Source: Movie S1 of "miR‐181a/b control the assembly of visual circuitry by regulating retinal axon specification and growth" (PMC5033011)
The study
The authors block the microRNAs miR-181a and miR-181b in medaka (Oryzias latipes) with morpholinos injected at the one-cell stage, and examine retinal neurons, their connections and vision.

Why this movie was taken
It is a 30 s excerpt of an optokinetic response test, done at 10 days post-fertilization. The larva is held dorsal-up in 3% methylcellulose at the centre of a drum, onto whose walls a moving black-and-white sine-wave grating is projected (20 cycles/360°, 7.5°/s). In the full 180 s test the grating changes direction every 60 s. The larva is lit from below with infrared light; there is no fluorescent marker. The two eyes are the large dark bodies. Green text gives stimulus settings (contrast, SF, TF, colours); the sign before the TF value differs between the first and last frames. From file order this should be the control larva (mismatched morpholinos), but the frames do not say so; the companion movie shows a miR-181a/b morphant. Recording was at 25 frames/s; 361 frames for 30 s suggests about 12 per second here. No scale bar.

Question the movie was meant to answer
How do the larva's eyes move while the grating moves around it?

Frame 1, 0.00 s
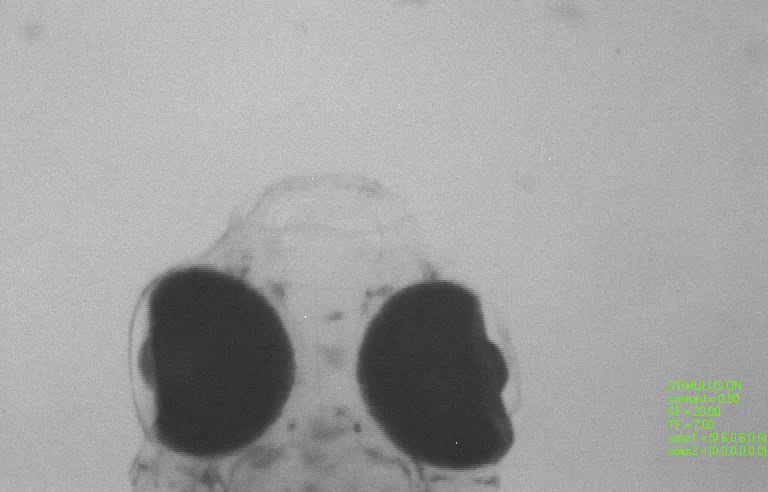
This medaka larva is performing, or about to perform, the optokinetic response, a reflex that keeps the visual world steady on the retina. In fish generally, photoreceptor signals pass through bipolar and amacrine cells to ganglion cells, whose axons cross to the opposite side of the brain. Direction-selective signals reach the pretectum, and brainstem oculomotor and abducens circuits then drive the extraocular muscles. Both eyes follow the pattern in a slow phase until quick phases reset them. miR-181a/b are known to act in amacrine and ganglion cell development, so eye movement here is a readout of whether that wiring works; this larva is probably the control.

Melanin, mostly in the pigment epithelium, makes the eyes opaque to the infrared backlight, while each lens bulges from the flatter outer face beneath a thin, clear cornea. That face serves as a pointer for gaze. The stimulus is already on, at 0.80 contrast. The eyes are turned together: the right eye points slightly toward the snout and the left slightly toward the tail, assuming an unmirrored dorsal view. This suits a conjugate gaze, but a single frame cannot tell tracking from a completed reset or a resting offset.

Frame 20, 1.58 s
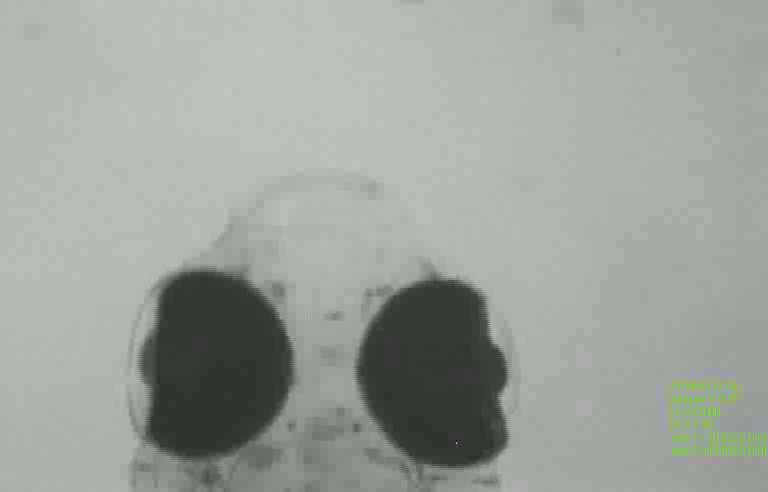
The larva ends a short leftward slow phase with a quick phase, then resumes tracking. Over the first 0.4 s both eyes drift leftward by about 2–3°, roughly the speed of the grating. Around 0.5 s the left eye is caught in mid-movement, its edge split between the two interlaced fields. By 0.58 s the left eye has swung noseward by about 14–17° and the right eye tailward by about 14°, while the head stays put: a conjugate rightward turn, given an unmirrored dorsal view. In vertebrates generally, saccadic burst neurons in the hindbrain excite the abducens nucleus, which contracts the right lateral rectus and, through internuclear neurons, the left medial rectus; that is probably what happened here.

Both eyes then drift back leftward by 1.58 s, far more slowly: the right eye by about 5–7° noseward, the left by only 2–3° tailward. This fits a slow phase driven by retinal motion signals, in which the noseward-moving eye starts sooner. The starting pose is therefore best read as late in a slow phase, rather than a completed reset or resting offset.

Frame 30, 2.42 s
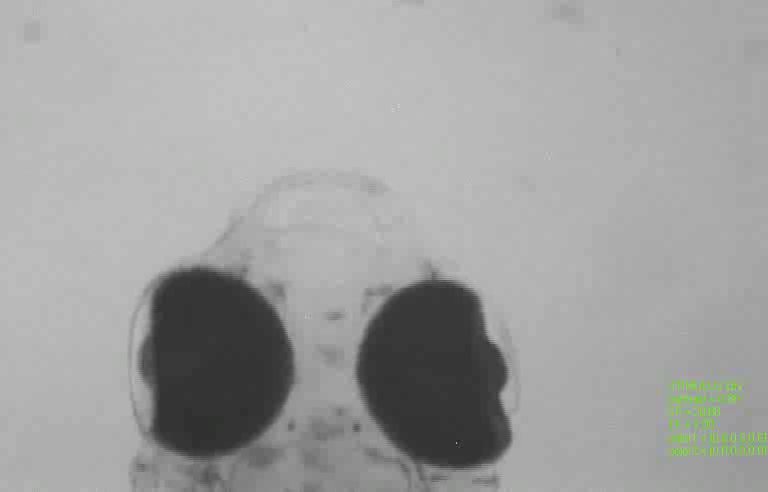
The larva is in a slow phase, turning both eyes together to follow the pattern. The left eye drifts tailward by about 6° and the right eye noseward by about 3–4°, while the head stays still, and no quick phase interrupts them. This extends the leftward drift that began after the reset and returns the eyes toward their starting pose, which strengthens the tracking interpretation. The left eye averages about 7°/s, close to the grating, and the right eye about 4°/s. Some lag is expected, because residual slip of the image across the retina drives this reflex, and the two eyes need not share it equally. An apparent step near 2.0 s coincides with a compression refresh, so finer speed changes are uncertain.

The left lateral and right medial recti are probably shortening gradually as their opponents relax, driven by left abducens motor neurons and internuclear neurons. Such matched direction suggests that retinal motion signals reach a shared brainstem command, though it does not show which eye supplies them.

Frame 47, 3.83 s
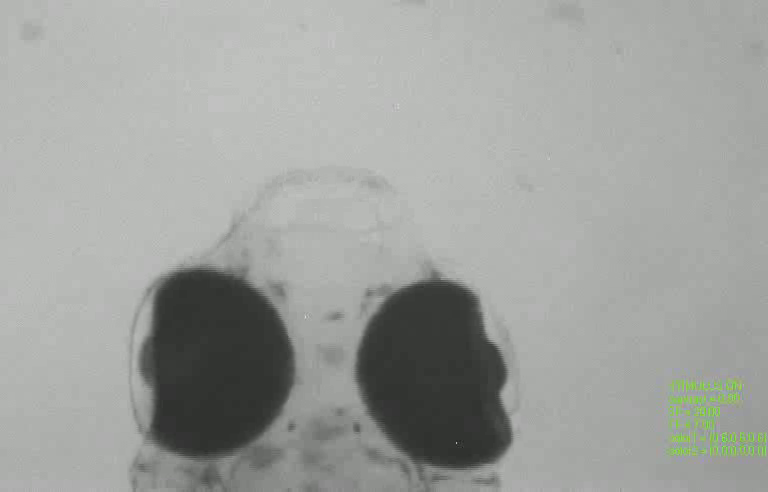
The larva finishes this slow phase with a small rightward quick phase of both eyes and then tracks leftward again, slowly. The left eye keeps drifting tailward until 3.00 s, by roughly 6–8°, and the right eye noseward by about 4°. By 3.08 s the left eye has turned back noseward by about 7–10° and the right eye tailward by about 4°, with the head in place. That is at least about 50°/s, so hindbrain burst neurons on the right probably drove it. It is only about half the size of the first reset in the left eye and a third in the right. A compression refresh at 3.00 s still shows the eyes before the turn, so the step is not produced by it.

Both eyes then drift leftward again by about 2° up to 3.83 s, at only 2–3°/s. Gaze does not stop, but retinal slip must be building up at this speed, so motion drive to the left abducens nucleus has probably not fully recovered after the burst. Variable tracking is common in fish larvae, so a slow stretch does not mean that the reflex has failed.

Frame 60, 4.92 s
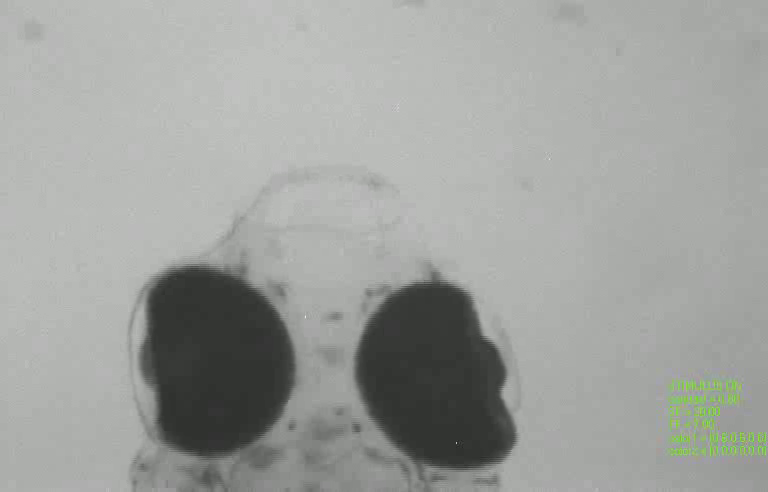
The larva goes on tracking: both eyes turn leftward together, in the same slow phase that began after the small reset, and it now gathers speed. The left eye's outer face swings tailward by about 6–7° and the right eye's noseward by about 4°, while the head stays still. Until 4.17 s both eyes drift by only about a degree; the left eye then turns at about 7°/s, close to the grating, and the right eye at about 3–4°/s.

Accumulated retinal slip has probably strengthened the pretectal drive to the left abducens nucleus. Its motor neurons would contract the left lateral rectus, and its internuclear neurons would recruit the right medial rectus. The shared direction supports a common command and argues against loss of the reflex, although the two eyes do not turn equally fast. No quick phase appears.

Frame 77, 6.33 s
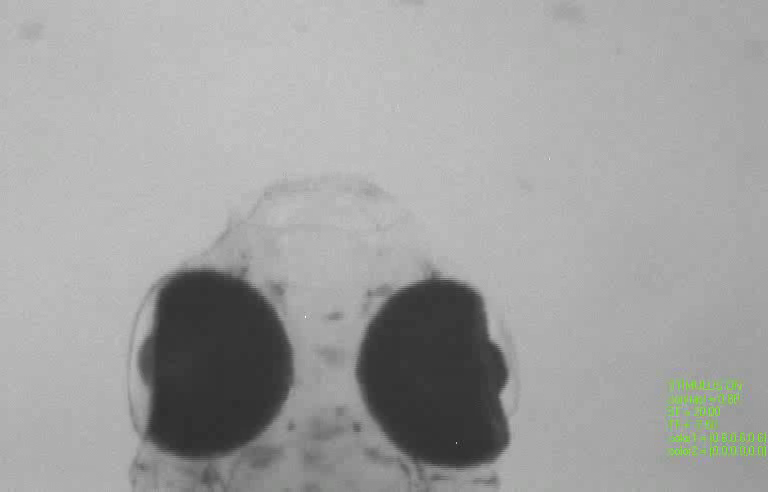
The larva ends its leftward slow phase with another large quick phase, resetting both eyes to the right. Until 5.33 s the left eye turns tailward and the right noseward by another 3° each, about 7°/s. Both eyes are then caught in transit at 5.42 s, and by 5.50 s the left has turned noseward by roughly 12–16° and the right tailward by about 13°, with the head still. That is at least about 70°/s, too fast for following the grating. The matched swing fits a hindbrain burst reaching the right abducens nucleus, probably triggered as the eyes neared an eccentric limit.

A leftward slow phase then resumes: by 6.33 s the right eye has drifted noseward by about 3° and the left eye tailward by a degree or less. As after the first reset, the noseward-moving eye leads, and the slow left eye suggests that motion drive is still rebuilding. At 6.33 s the stimulus readout changes from about 7.00 to −7.50, so the grating has just reversed; the eyes have not yet had time to answer.

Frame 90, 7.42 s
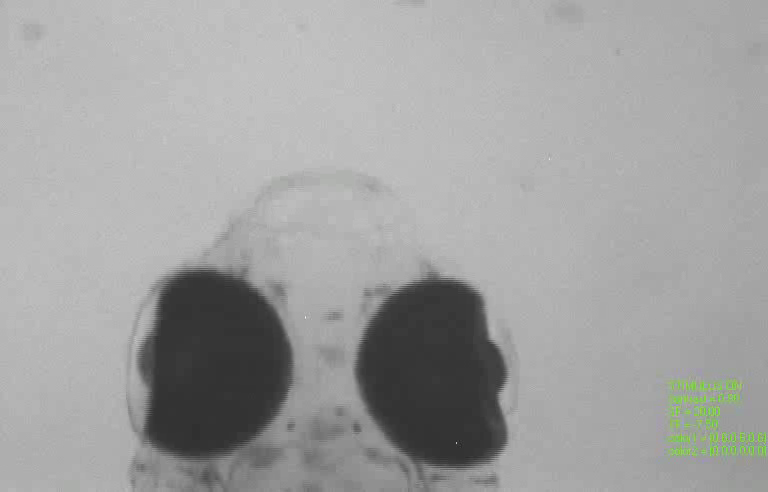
The larva carries its leftward slow phase on for about 0.4 s after the grating reverses, then turns both eyes the other way. The left eye drifts tailward and the right noseward by another 1.5–2° until about 6.75 s, and both are nearly still to 6.9 s. By 7.42 s the left eye has turned noseward by about 4° and the right tailward by about 2–2.5°. The change is gradual, near tracking speed and far slower than a reset, and the readout has carried a minus sign since 6.33 s. A response to reversed motion is therefore much likelier than a quick phase.

The delay of about half a second is the time the reflex needs to change sign: the leftward drive must decay while direction-selective signals recruit the pretectum on the other side and, through it, right abducens neurons. A further rightward drift would confirm this.

Meanwhile the translucent snout front shifts back and forth, most clearly around 6.5 s and 7.0–7.3 s, while the head stays in place. This is probably jaw movement, perhaps buccal ventilation, rather than head turning.

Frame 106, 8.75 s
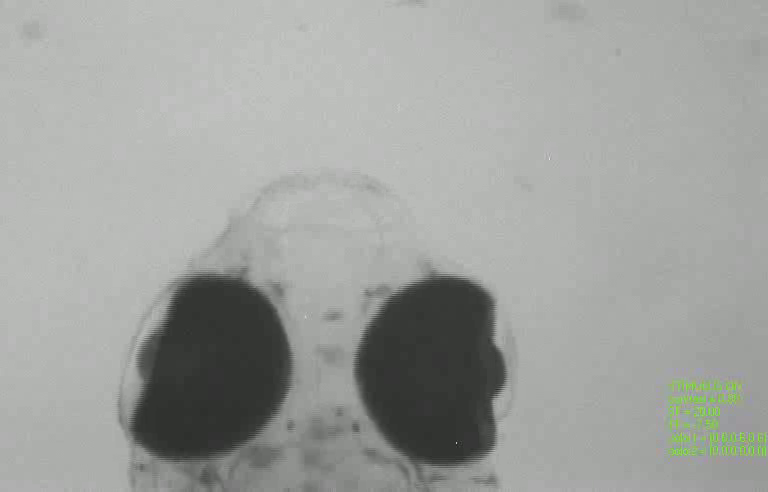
The larva is now following the grating in a rightward slow phase, opposite to its earlier tracking. The left eye turns noseward by roughly 13° and the right eye tailward by about 10°, while the head stays still. The averages, about 10 and 8°/s, are at or a little above the grating's 7.5°/s, and the readout shows a negative temporal frequency. Together these strongly support a response to the grating reversal; the half second in which the old drift died away before the turn was probably the time the circuit needed to change drive.

Direction-selective retinal signals are now probably recruiting the right abducens nucleus, shortening the right lateral and left medial recti as their opponents relax. Passive recentring is unlikely, since the eyes move further in the direction that the last reset took them.

Progress is a little slower from 7.83 to 8.08 s, near a compression refresh, and otherwise steady. No quick phase has appeared yet.

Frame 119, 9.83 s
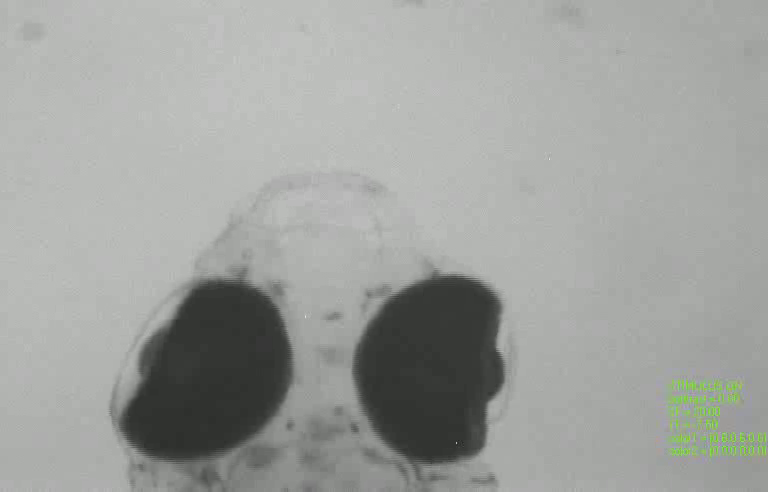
The larva extends its rightward slow phase, carrying both eyes further from centre without a reset. The left eye turns noseward by roughly another 9–10° and the right tailward by about 8°, while the head stays still. Neither eye swings back, and the averages of about 9 and 7°/s fit tracking of the grating's 7.5°/s.

Since turning around near 6.8 s the left eye has moved about 26°, well beyond the 14–17° of the two large quick phases. Right abducens motor neurons and internuclear neurons are therefore probably firing at steadily rising rates, holding the right lateral and left medial recti progressively shorter against elastic pull. A leftward quick phase would be expected soon.

The two eyes keep nearly equal pace through this long ramp, as a shared abducens command to both would produce. The left eye's slight excess is in the direction expected from the stronger drive for noseward motion known in lateral-eyed animals (PMC6910917), but it is close to the measurement error.

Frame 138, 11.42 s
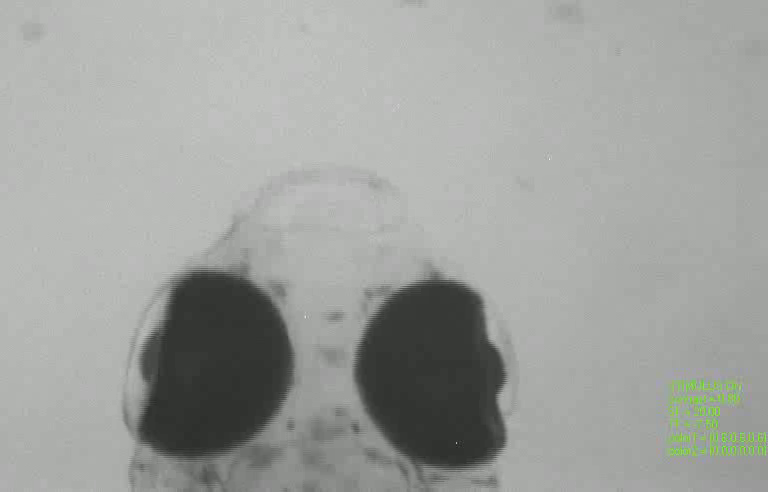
The larva makes the expected leftward quick phase, then resumes rightward tracking. Until 10.42 s the left eye creeps noseward by another 3–4°, near grating speed. By 10.67 s the left eye has swung tailward by about 23° and the right eye noseward by roughly 20°, while the head stays still. The left eye's turn averages about 90°/s and is faster at its peak, far too fast for following the grating. Burst neurons on the left side of the hindbrain probably excited the left abducens nucleus, contracting the left lateral and right medial recti, while their opponents were inhibited.

The left eye then turns noseward again by about 5° by 11.42 s, roughly 6–7°/s, so tracking resumes with little visible pause. The right eye settles a little further until about 10.9 s and then drifts tailward by only 1–2°, so the noseward-moving eye leads again.

Slow and quick phases have now both swapped direction, which confirms the response to grating reversal. This reset is about one and a half times the large earlier ones, fitting the more eccentric gaze before it.

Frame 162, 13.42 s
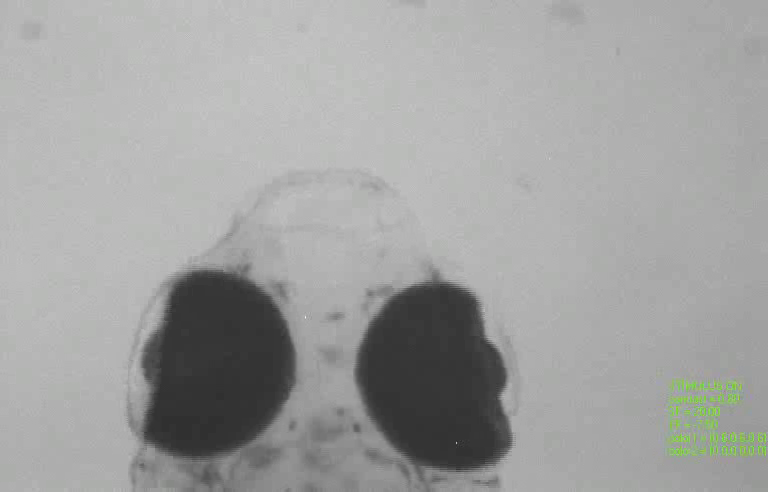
The larva completes another rightward slow phase and makes a second leftward quick phase, so the reversed reflex is now cycling. From 11.42 to 13.25 s the left eye turns noseward by about 15° and the right tailward by roughly 12°, while the head stays still. The left eye's average, about 8°/s, is close to the grating's 7.5°/s, and it keeps advancing up to the reset. By 13.42 s the left eye has swung back tailward by about 18° and the right noseward by about 16°. That is at least 100°/s for the left eye, so a left-sided hindbrain burst is again the probable cause.

This reset starts from a less eccentric pose than the last one and is smaller, but it brings the left eye to nearly the same pose. Such scaling would fit a burst that recentres gaze rather than adding a fixed step, although two resets are few.

The left eye again turns somewhat further than the right in the slow phase, consistent with a mild noseward bias, but measurement error remains possible.

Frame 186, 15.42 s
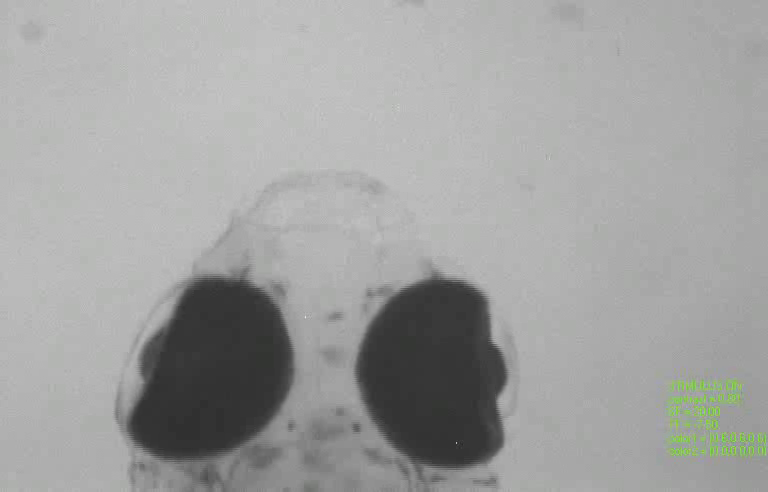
The larva makes another rightward slow phase, its third since the grating reversed, and no quick phase interrupts it. The left eye turns noseward by about 12° and the right eye tailward by roughly 7°, while the head stays still. The left eye averages about 6°/s, a little below the grating's 7.5°/s. The reset runs on by a degree or so to about 13.6 s; the left eye then gains only about 2° by 14.1 s before turning steadily at nearer 8°/s. Retinal motion drive may need a moment to rebuild after a reset, although the previous reset showed no such clear pause.

The left eye is still about 6° short of the pose from which it was last reset, so right abducens firing is probably rising toward its earlier peak. The right eye lags clearly behind the left early in this cycle, again with the noseward-moving eye leading, so the difference is repeating.

The snout front retracts briefly near 14.1 and 15.1 s, close to compression refreshes; this is probably jaw movement continuing independently of gaze.

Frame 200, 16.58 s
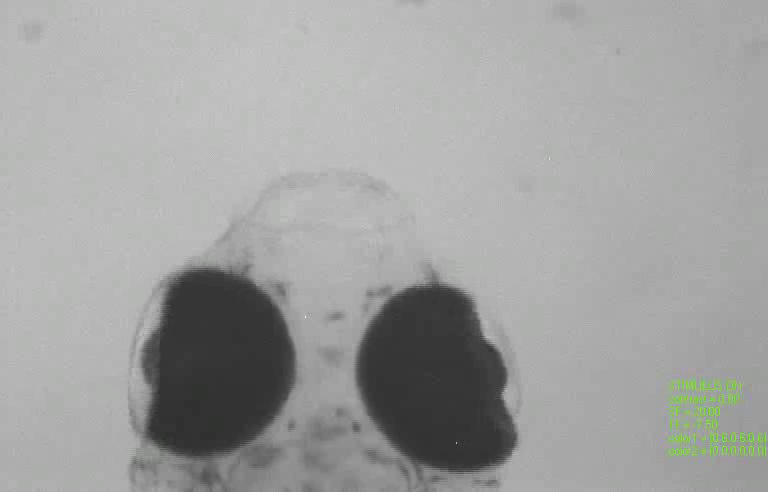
The larva ends its third rightward slow phase with another leftward quick phase, so the reversed reflex keeps cycling. Until 16.42 s both eyes turn rightward by another 7–8°, the left noseward and the right tailward, close to grating speed, so the right eye no longer lags. By 16.58 s the left eye has swung tailward by about 22° and the right noseward by roughly 19°, while the head stays still. The left eye's turn is at least about 130°/s, which fits a left-sided hindbrain burst contracting the left lateral and right medial recti as their opponents relax.

The left eye resets from within one or two degrees of the pose of its previous reset, which would suit an eccentricity threshold. It also lands close to the earlier landing pose, so this third example strengthens the recentring idea. The right eye lands about 4° further noseward than last time, so the two eyes are now somewhat more converged.

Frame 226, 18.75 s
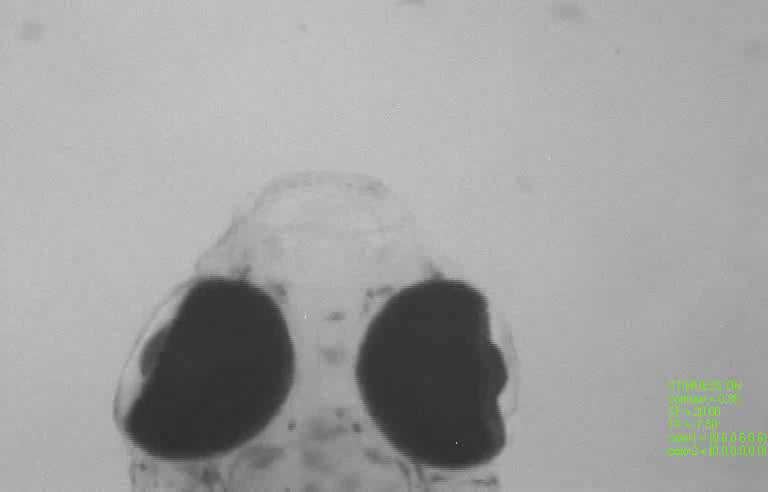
The larva resumes its rightward slow phase, the fourth since the grating reversed, and no quick phase interrupts it. The left eye turns noseward by about 17–18° and the right tailward by roughly 10–11°, while the head stays still. Those averages, about 8 and 5°/s, straddle the grating's 7.5°/s, and the left eye, moving noseward, leads again.

Both eyes stay almost where the reset left them until about 16.75 s. The left eye then turns at about 7°/s and speeds up to about 9°/s after 17.3 s, so the start of this slow phase is only briefly delayed. That still suits a retinal motion drive that rebuilds after a quick phase, probably through slip-driven pretectal input to the right abducens nucleus, but with a shorter delay than in the previous cycle.

The left eye is now within several degrees of the pose that preceded its last reset, so another leftward quick phase may be near.

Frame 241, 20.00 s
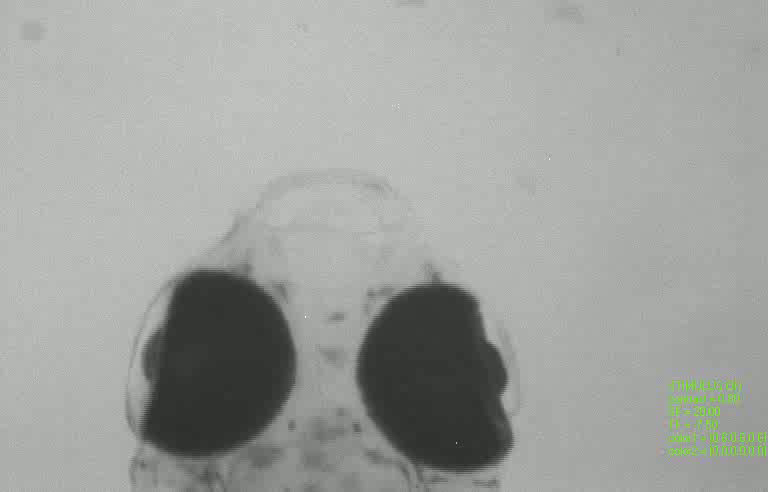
The larva ends its fourth rightward slow phase with the expected leftward quick phase, its fourth since the grating reversed. Until 19.83 s the left eye creeps noseward by another 7°, slowing after 19.58 s, while the right eye turns tailward by about 12°, roughly 11°/s, and so makes up the ground it lost early in the cycle. By 20.00 s the left eye has swung tailward by about 20° and the right noseward by about 18°, while the head stays still. The left eye's turn is at least about 110°/s, again consistent with a left-sided hindbrain burst.

These resets now recur roughly every 3 s, about the time tracking at 7–8°/s needs to build a 20–25° excursion. That suggests eye eccentricity helps to trigger the burst, though a timer could look similar here. Both eyes stop about 4° short of their previous landing poses, so this reset recentres gaze a little less completely.

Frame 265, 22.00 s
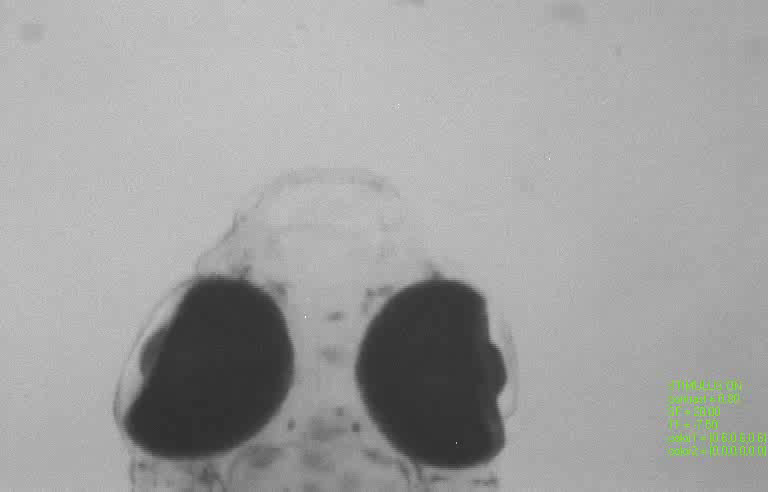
The larva is in its fifth rightward slow phase since the reversal, with no quick phase interrupting it. The left eye turns noseward by about 12–13° and the right tailward by roughly 7°, while the head stays still. The left eye's average, about 6°/s, is a little below the grating's 7.5°/s.

Both eyes barely move between 20.00 and 20.33 s, so the last reset was essentially finished at 20.00 s and the left eye did land short of its earlier pose. Landing poses therefore cluster without being exactly fixed.

The left eye gains only about 2° by 20.67 s, then turns at nearer 8°/s; the right eye hardly moves until about 20.8 s. This slow start is clearer than after the previous reset and resembles the one at 13.6–14.1 s. It suits the idea that slip-driven pretectal input to the right abducens nucleus must rebuild after each burst, with a delay that varies. The left eye remains several degrees short of its last reset pose.

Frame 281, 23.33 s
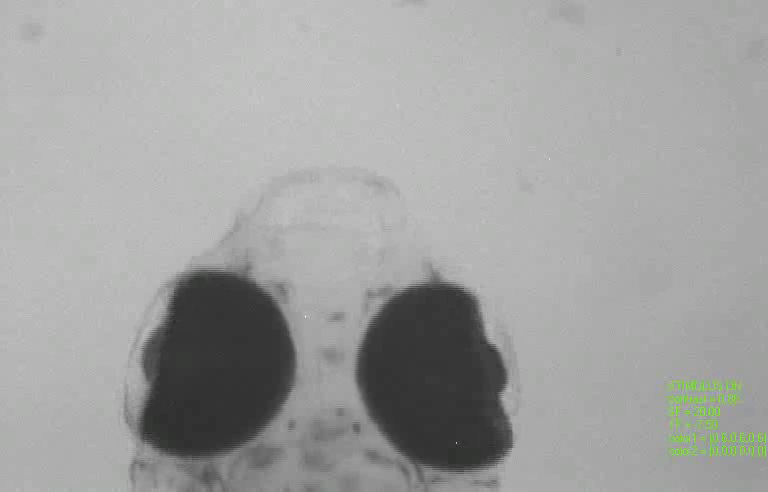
The larva ends its fifth rightward slow phase with another leftward quick phase, also the fifth since the grating reversed. Until 23.08 s the left eye keeps turning noseward by about 7° and the right eye tailward by roughly 10°, while the head stays still. The averages, about 6 and 9°/s, straddle the grating's 7.5°/s, so retinal motion drive was probably intact up to the reset, and the right eye again catches up late.

By 23.33 s the left eye has swung tailward by about 17–18° and the right noseward by roughly 17°. The left eye's turn averages at least about 70°/s, again fitting a left-sided hindbrain burst that contracts the left lateral and right medial recti.

The last three resets are spaced about 3.3 s apart and start from similar poses, so this cycle still cannot separate an eccentricity trigger from a timer. The left eye lands about 2° short of its 20.00 s landing pose, so this reset is slightly smaller.

